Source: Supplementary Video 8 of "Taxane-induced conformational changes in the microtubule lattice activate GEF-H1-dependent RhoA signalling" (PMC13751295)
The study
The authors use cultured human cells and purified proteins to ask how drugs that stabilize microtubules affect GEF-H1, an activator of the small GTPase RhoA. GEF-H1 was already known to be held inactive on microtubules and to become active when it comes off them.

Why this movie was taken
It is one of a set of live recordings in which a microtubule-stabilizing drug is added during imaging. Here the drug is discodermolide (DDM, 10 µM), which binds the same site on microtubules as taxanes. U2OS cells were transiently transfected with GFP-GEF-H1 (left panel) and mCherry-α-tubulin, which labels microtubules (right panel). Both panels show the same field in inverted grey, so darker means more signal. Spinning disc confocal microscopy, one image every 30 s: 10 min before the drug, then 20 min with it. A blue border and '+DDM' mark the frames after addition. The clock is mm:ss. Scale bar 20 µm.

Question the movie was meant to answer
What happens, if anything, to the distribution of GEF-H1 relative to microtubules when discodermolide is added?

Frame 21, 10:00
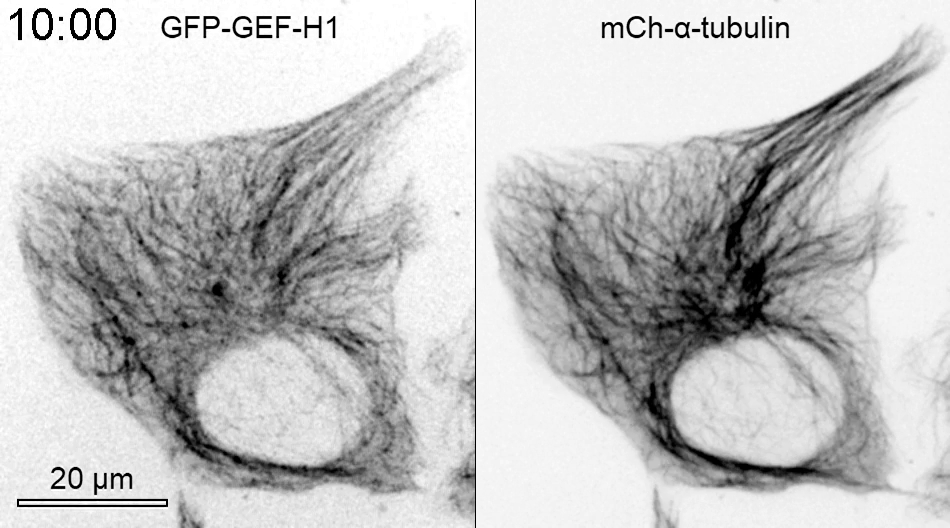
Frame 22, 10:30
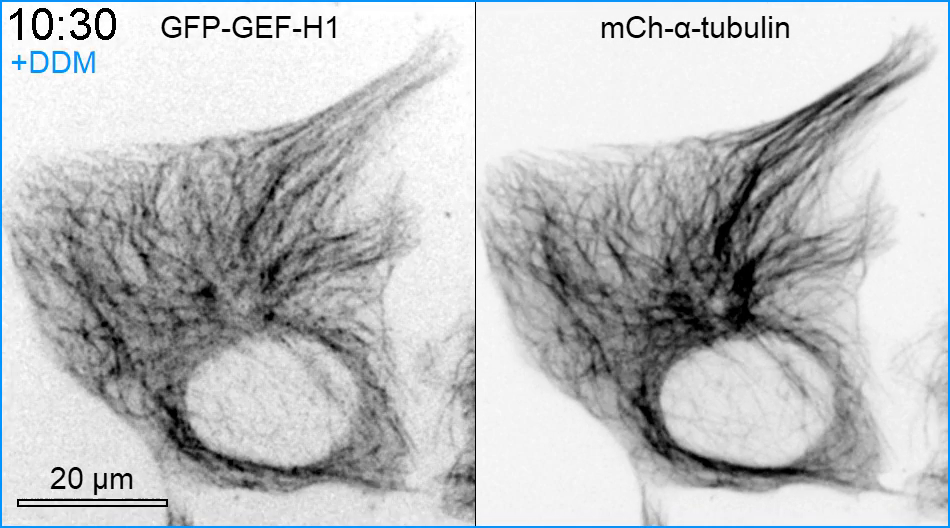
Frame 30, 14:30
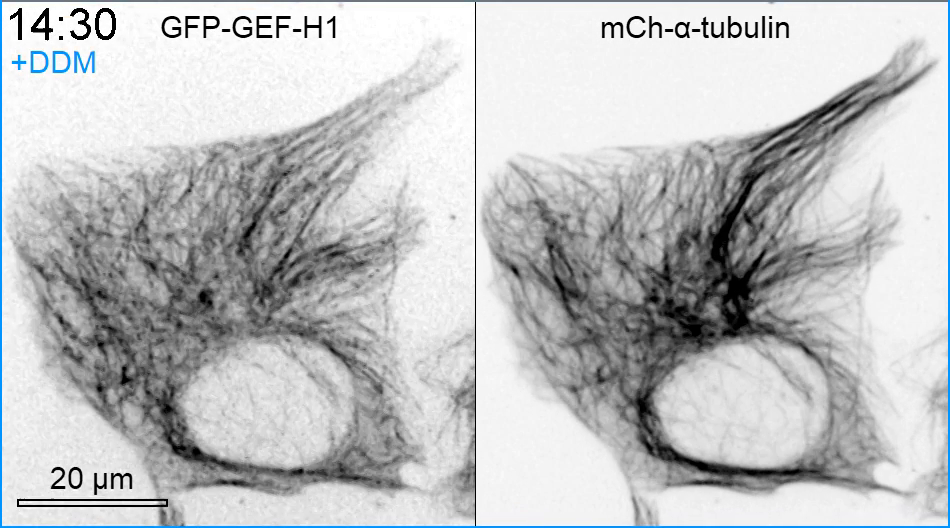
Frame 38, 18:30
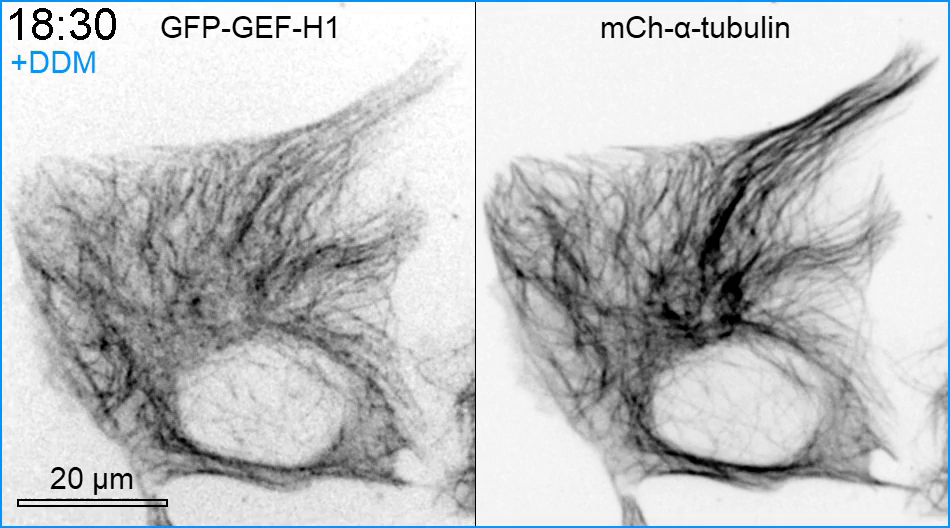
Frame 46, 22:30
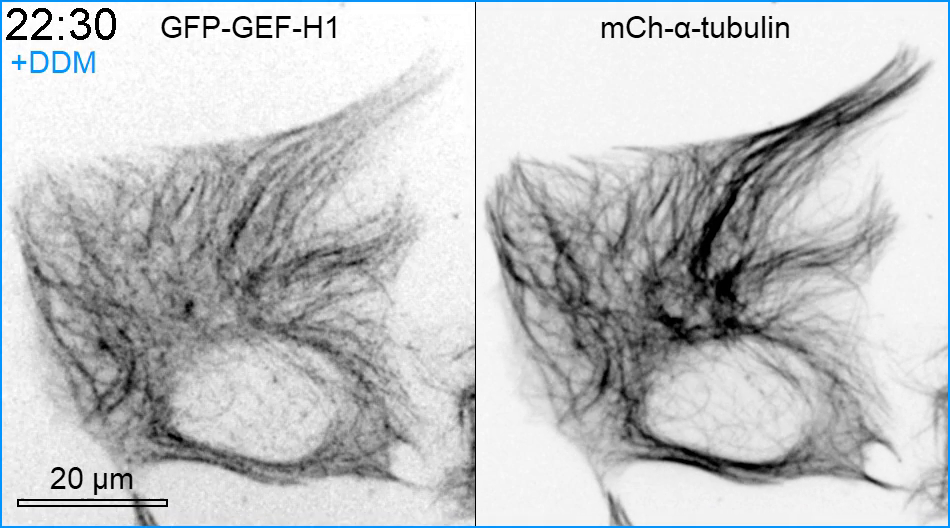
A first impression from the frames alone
GEF-H1 stays on microtubules for 20 min in discodermolide while the array itself visibly changes. Seen: at 14:30, 22:30 and 30:00 GFP-GEF-H1 still traces the same filaments as mCherry-tubulin. No lasting haze replaces it, even on fine single-looking tracks over the nucleus where loss would be easiest to see. Over the same time tubulin filaments sharpen, change less between images and bundle at the edge, which suggests the drug reached its target (inference; some bundling also came before the drug). According to the notes, paclitaxel, at the same site, empties most filaments within about 30 s in a companion recording. Occupying the taxane site and stabilizing the polymer therefore appears insufficient for release. A guess is that GEF-H1 senses a lattice spacing or lateral conformation that only some ligands impose.

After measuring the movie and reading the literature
GEF-H1 keeps to microtubules when discodermolide is added
In the one filmed cell, a signalling protein that sits on microtubules stays largely there for 20 minutes after discodermolide is added, whereas paclitaxel, a drug that binds the same site, knocks much of it off within about a minute in two other movies, as the source paper itself reports.

GEF-H1 is a RhoA activator that is silent while held on microtubules. The movie asks whether discodermolide, which shares the taxane site, lets it go. Limits first: this is one cell, no other discodermolide movie carries GEF-H1, the only vehicle movie is in another cell type, and no cell received paclitaxel after discodermolide in the movies I opened.

In this cell (1 of 1) GEF-H1 stays largely bound. GFP traces the tubulin network to the last frame, including fine tracks over the nucleus. I measured how closely GFP follows tubulin locally. Over four settings, the step at drug addition was -0.002 to -0.041 with a per-frame background and -0.097 with a fixed one, which is affected by a background jump at frame 22. DMSO gave -0.048 to -0.096, so adding liquid alone can do this. Paclitaxel gave -0.142 to -0.257 in 2 of 2 movies, so the measurement finds the release that is visible by eye. On/off-filament GFP was 1.51 before and 1.52 at the end under discodermolide, against 1.43 to 1.22 with paclitaxel.

The array also changes. Successive tubulin images become more alike, 0.81 to 0.92, while DMSO barely moves, 0.73 to 0.76. That fits a drug that has reached its target. Sharper tubulin contrast alone does not show it, since it rose with DMSO too.

Retention is not uniform. Coupling falls about 20% by 30:00, and in a bundled arm GFP per tubulin drops from 0.48 to 0.24 while the right fan holds. Uniform bleaching cannot do this. But the decline began before the drug, the paclitaxel cell drifted before its own drug, and bundles are poor in GEF-H1 in all four movies, as expected if it avoids stable microtubules. The DMSO bundles did not lose further GEF-H1, so the cause stays open.

The inference that GEF-H1 reads lattice spacing cannot be tested in these pixels. The paper tests it: fixed cells (37, 41 and 37 for DMSO, paclitaxel and discodermolide), loss of EB comets, purified proteins and cryo-EM, with its reply to reviewers adding fibre diffraction. Figure images were not available, so this rests on text and legends. Overexpression is a real caution: the authors say GEF-H1 above 2-10 times endogenous resists paclitaxel, and this cell's level is not given.

The finding is real, its reading is well supported, and both are the paper's own stated result. Only the regional drift is left over; a U2OS vehicle series comparing bundled and unbundled regions would decide it.

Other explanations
1. DDM did not reach its target: about 3%. Against: tubulin correlation rises 0.81 to 0.92 while DMSO goes 0.73 to 0.76; EB loss in the paper. The engagement readout here is indirect.
2. This cell expresses so much GEF-H1 that even PTX would not release it: about 5%. For: the authors say GEF-H1 above 2-10 times endogenous cannot be displaced by Taxol, and the expression level of this cell is not given. Against: they analysed only the 2-10 times range; 500 pM in vitro data.
3. Slow partial release from a subset by DDM: about 8% as a side effect. For: arm ratio halves after the drug, faster than before. Against: began before the drug; PTX U2OS also drifts before its drug (0.76 to 0.65); DMSO coupling falls too (0.68 to 0.59).
4. Bleaching, focus or display scaling contributing to the late drift: about 30%. Uniform bleaching cannot make the arm fall while the right fan holds; thickness, chromatic focus and non-linear display are not excluded.

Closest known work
PMC13751295 (opened): same experiment, result and interpretation, with cell counts and purified proteins. Left as new: only the regional drift, one cell, uncontrolled.
PMC13559774 (opened by passages): PTX releases GFP-GEF-H1 almost instantly; GEF-H1 prefers tyrosinated over acetylated microtubules; the word search found no discodermolide passage; stresses K40 rather than lattice spacing.
PMC13492380 (opened by passages): PTX analogues that separate stabilisation from lattice change; motors and MAPs, no GEF-H1 passage found.
PMC10049219 (opened by passages): taxane-site structures; discodermolide does not give the helical M loop; no GEF-H1 in the passages read.
PMC11471893 (abstract opening only, not opened): StableMARK microtubules have expanded lattices.

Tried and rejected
Tubulin local CV as proof of drug action: rises in DMSO as well (about 0.34 to 0.38). Frame-22 change as release: small, coincides with a GFP background jump, and DMSO addition gives a step as large. Original DMSO step of -0.022 as a clean zero: revised, since allowing channel shifts gives -0.048 to -0.096. DMSO late dip (frame 35, r 0.40): inferred to be between-channel misalignment from movement. DMSO tail as a parallel of the arm: 0.93 to 0.91, no steady trend. Whole-cell bundle/mid ratio: falls in DDM (0.74 to 0.63) but also in PTX U2OS from before drug (0.89 to 0.79), so not DDM-specific; in DMSO it does not fall after addition (0.67 to 0.73), which is against calling the decline universal. Fixed-box on/off ratios: unstable in dim areas. Video 10's legend text says discodermolide but its title and on-screen label say DMSO; treated as DMSO.

